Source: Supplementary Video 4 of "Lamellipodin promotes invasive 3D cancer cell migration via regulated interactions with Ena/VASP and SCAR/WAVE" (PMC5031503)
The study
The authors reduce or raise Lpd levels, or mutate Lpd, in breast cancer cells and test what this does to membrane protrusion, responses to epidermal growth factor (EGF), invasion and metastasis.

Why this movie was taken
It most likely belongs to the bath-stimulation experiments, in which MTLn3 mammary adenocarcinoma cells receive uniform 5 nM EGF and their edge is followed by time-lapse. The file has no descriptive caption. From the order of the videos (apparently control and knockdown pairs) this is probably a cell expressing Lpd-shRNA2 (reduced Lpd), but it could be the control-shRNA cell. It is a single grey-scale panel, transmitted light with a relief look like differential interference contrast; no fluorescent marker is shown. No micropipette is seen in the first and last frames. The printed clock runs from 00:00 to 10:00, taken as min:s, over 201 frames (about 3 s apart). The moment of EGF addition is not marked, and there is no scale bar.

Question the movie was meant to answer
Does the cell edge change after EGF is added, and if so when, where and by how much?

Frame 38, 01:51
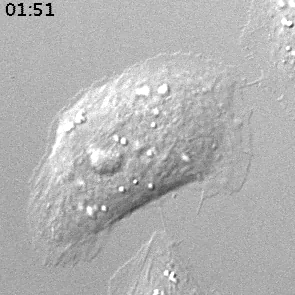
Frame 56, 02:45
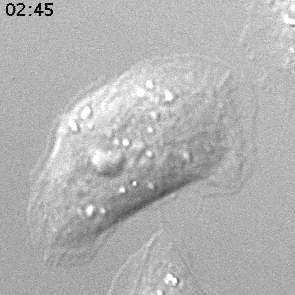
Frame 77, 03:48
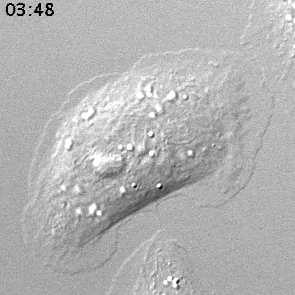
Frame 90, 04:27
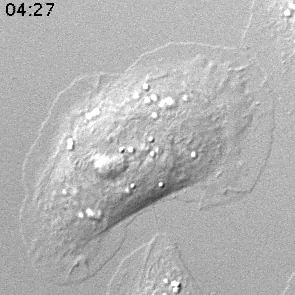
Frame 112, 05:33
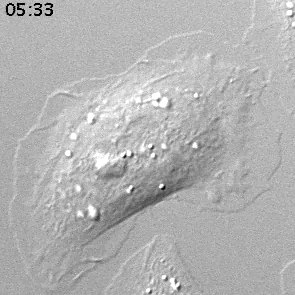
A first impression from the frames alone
The new sheet stops at the tip of a pre-existing retraction fibre, which seems to become its corner. A short oblique fibre projects from this margin from the first minute. It stays in place through the focus disturbance and up to about 03:24. When the sheet advances here (about 03:48-04:27), its angular corner forms at nearly the spot where the fibre's outer end had been. It stays there for at least another minute while the edge farther along the rim keeps moving. The notes treat the fibre and the corner separately. Together they suggest that an old adhesion at the fibre tip is reused as an anchor and that membrane fills in like a web along the fibre. The positional match is seen; adhesion reuse is inference.

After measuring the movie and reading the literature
Spreading cell edge follows an old fibre
In one cancer cell given growth factor, the corner of the spreading edge slid out along a thin fibre that was already there, nearly stopped just short of its tip for about two and a half minutes, and then moved past it.

One fibre in one cell is the whole evidence, and whether it anchors the edge cannot be tested here: no adhesion protein was imaged and no fibre was cut.

What is seen is simple. An EGF-treated carcinoma cell, identified by the paper's figure as the Lpd-knockdown cell, spreads a thin sheet. After registration on a fixed speck, a short oblique fibre proves stationary, its tip unmoved from the first minute to 06:45. The corner of the sheet lies on the fibre line before the sheet advances, slides outward along it from about 02:45 to 03:57, and nearly stops about 0.3-1 um short of the tip, leaving a stub of fibre outside. At about 06:35 the edge restarts, and it runs about 13 px past the tip by 08:27. So the corner and the fibre do belong together, but the corner does not form at the tip, and any anchor is temporary.

Is the stop due to the fibre? The test is weak and mixed. Beside the fibre the edge stalls for about 170 s. Of 18 fibre-free lines around the cell with usable traces, 2 stalled longer, one of them a stretch of the upper edge that hardly moved at all. Edge well along the rim kept advancing while the fibre site stood still. But edge only 5-15 px away stood nearly as still, one line even more so, and the lower margin later stalled and restarted as a whole. A fixed point could hold back its surroundings, but a margin-wide pause would look similar. I therefore give the fibre as rail and brief stop about 55%, and an unrelated margin pause about 33%.

In the control cell an edge cusp also rides along a long fibre, by eye, with the tip off-screen. None of the three other movies opened offers a free tip met by an advancing edge. Nothing here speaks to Lpd. Corners also arise where no fibre was seen.

The source paper reports overall protrusion and does not discuss fibres or corners in the text, figures and supplement examined. The behaviour itself is known: lamellipodia advance along filopodium adhesions, pause at the distal end and may resume after about a minute (PMC4167701), and dividing cells respread along retraction fibres (PMC7614879). Only the setting is new. A decisive test would count stalls at fibre tips against matched fibre-free sites in many control and knockdown cells, with a paxillin marker and fibre cutting.

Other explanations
1. Pause of the lower margin unrelated to the fibre (about 33%). For: low215 and low222 stall almost equally in frames 75-105; the margin stalls and restarts together (about frames 103-132); 2 of 18 fibre-free lines stall longer. Against: a fixed point could also hold back nearby membrane, and low232 moved 11 px. The corner staying on the fibre line is not explained by this alone.
2. Tip adhesion reused as the fixed corner, as first written (about 10%). For: the corner is near the tip and pauses. Against: it was on the fibre earlier, stops short with a stub outside, and is overrun.
3. Drift, focus or splice artefact (about 2%): speck registration and the timing of the jolt (frames 21-24) speak against it.
Note: angular corners also arise without an earlier visible fibre, at the lower right in frames 118-160, so a corner alone is weak evidence.

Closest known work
Nearest: PMC4167701 (passages opened). In spreading rat embryonic fibroblasts with beta3-integrin-EGFP the lamellipodium advances along an adherent filopodium shaft, pauses at the distal end of the adhesion, and in the faster case pauses about 60 s then resumes and leaves it behind. Same: advance along a fibre, pause, overrun. Different: new labelled filopodia in fibroblasts; here one unlabelled pre-existing fibre in an EGF-treated Lpd-knockdown carcinoma cell. Left as new: only the setting.
PMC7614879 (passages opened): daughter cells respread along tip-tethered mitotic retraction fibres. Same: old fibres guide renewed spreading. Different: mitosis, no edge kinetics at one fibre.
PMC3414788 (passages opened): adhesion and protrusion under EGF by TIRF; nothing on fibre tips in the passages read.
PMC2639383 (not opened; search abstract): Arp2/3 in filopodia of spreading cells.

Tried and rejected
Fixed-tip anchor: disfavoured by the stub and the overrun. A stall sharply confined to the fibre: not supported, since low215 and low222 stalled nearly as much. The earlier estimate of a roughly 90 s stall special to the fibre is withdrawn. Drift: excluded by speck registration.
Measurement failures: the first drift script failed. The x = 215 trace in a check jumped to an inner feature; it was redone correctly in a check. In a check, nine lines were set aside by inspection because the trace left the edge for all or part of the time (top75, top90, top105, top120, left155, left185, left200, right110, low240); the selection was by eye, left140, left170 and left230 hold only from about frame 60, and right120 briefly bridges a gap. A check corner y is biased in early blocks because the edge merges with the fibre's dark side, so visual values were used there. Saturated control views were replaced by a check.

